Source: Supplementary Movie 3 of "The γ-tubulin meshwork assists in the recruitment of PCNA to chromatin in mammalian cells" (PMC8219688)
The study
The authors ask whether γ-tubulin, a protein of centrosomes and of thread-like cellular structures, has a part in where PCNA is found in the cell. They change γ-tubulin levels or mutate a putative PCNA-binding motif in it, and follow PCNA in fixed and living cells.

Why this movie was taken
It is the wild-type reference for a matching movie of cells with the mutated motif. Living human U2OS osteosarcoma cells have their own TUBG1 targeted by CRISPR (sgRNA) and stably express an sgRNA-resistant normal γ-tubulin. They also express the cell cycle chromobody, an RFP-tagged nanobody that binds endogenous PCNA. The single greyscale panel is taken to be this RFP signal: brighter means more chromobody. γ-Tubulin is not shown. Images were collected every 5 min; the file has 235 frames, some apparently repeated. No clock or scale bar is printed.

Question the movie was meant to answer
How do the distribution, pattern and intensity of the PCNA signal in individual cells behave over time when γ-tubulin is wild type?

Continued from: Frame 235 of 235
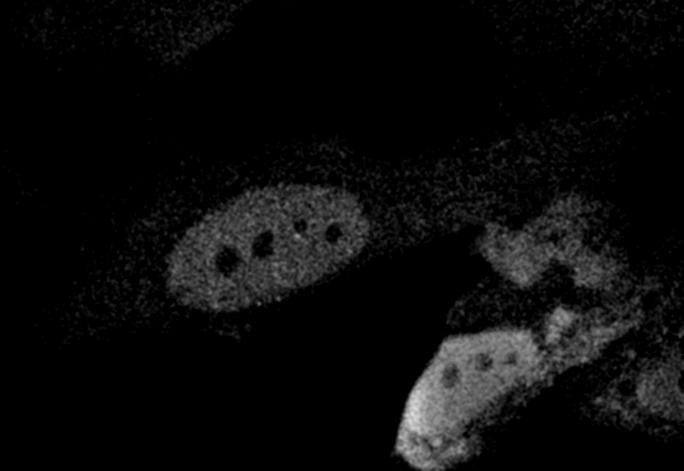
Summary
PCNA clamps load onto DNA at replication sites and return to a diffuse pool when replication ends; the chromobody shows where they gather. Times take 5 min per frame; no repeated frames were found. The left cell entered S phase on camera: nearly even, dim PCNA gave way to small foci between about 0.5 and 1 h. These brightened into a dense mesh by about 3.5–6.5 h, then resolved into separate foci from about 9 h. Beads lined the nuclear edge by 10–11.5 h, and interior patches, probably perinucleolar, thickened by 12–15 h. These merged into compact clusters by about 15.5–16 h, which dispersed between about 16.5 and 17.5 h. By 19.5 h PCNA was almost even around four nucleoli, most likely in G2.

The top cell held foci from the start for about 11 h, then mostly left view. The dim central and three-nucleolus cells showed no clear foci while visible, despite repeated contraction and spreading. These shape changes probably explain much of the three-nucleolus cell's fluctuating brightness.

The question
The movie answers this well for one cell. With wild-type γ-tubulin, PCNA in the left nucleus passes through a whole ordered S-phase series: diffuse (frame 1), foci (16), dense mesh (77), peripheral beading (139), interior patches (176), clusters (about 191) and dispersal (202–225). Its mean nuclear signal rises about tenfold, peaks near 8 h, drops by about a quarter as the clusters disperse, and ends near half its peak. Its projected nuclear area grows by about 60%. Other cells keep diffuse PCNA, so pattern and intensity differ between cells.

The cell in the matching mutant movie also goes from diffuse to focal in the first hour, then gains a rim, but shows no large clusters or even dispersal within its 235 frames. One cell per condition cannot separate a mutation effect from cell-to-cell variation. Mitosis is not seen. Cell thickness and focus confound intensity, the black level is clipped so weak diffuse PCNA is under-represented, and γ-tubulin is not shown. Its role needs many tracked cells.

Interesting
1. S phase in the left cell lasts about 16.5–17 h, against an average of 7.2 h in HeLa cells with a PCNA chromobody (PMC3447815). Imaging light, chromobody binding, altered γ-tubulin expression or the cell line could slow replication. I am fairly sure of the span if the 5-min interval holds, not of the cause. Test with untreated U2OS cells, lower light doses, EdU pulses and DNA-fibre fork speeds.

2. Left-nucleus signal falls as replication ends, while the three-nucleolus nucleus brightens at times. Uniform bleaching alone therefore does not fit; chromobody turnover, PCNA loss, unloading into an under-displayed diffuse pool or thickness changes might. The dimming is clear, the cause uncertain. Test with z-stacks, a volume marker and tagged endogenous PCNA.

3. The three-nucleolus cell shows no clear foci throughout the 19.5 h. It could be in a long G1, quiescent or delayed in G2. I am fairly confident that foci are absent, but not of the stage. Test with longer imaging, FUCCI or CDK2 reporters, and DNA content with p21 staining; compare shorter or dimmer illumination to exclude phototoxic arrest.

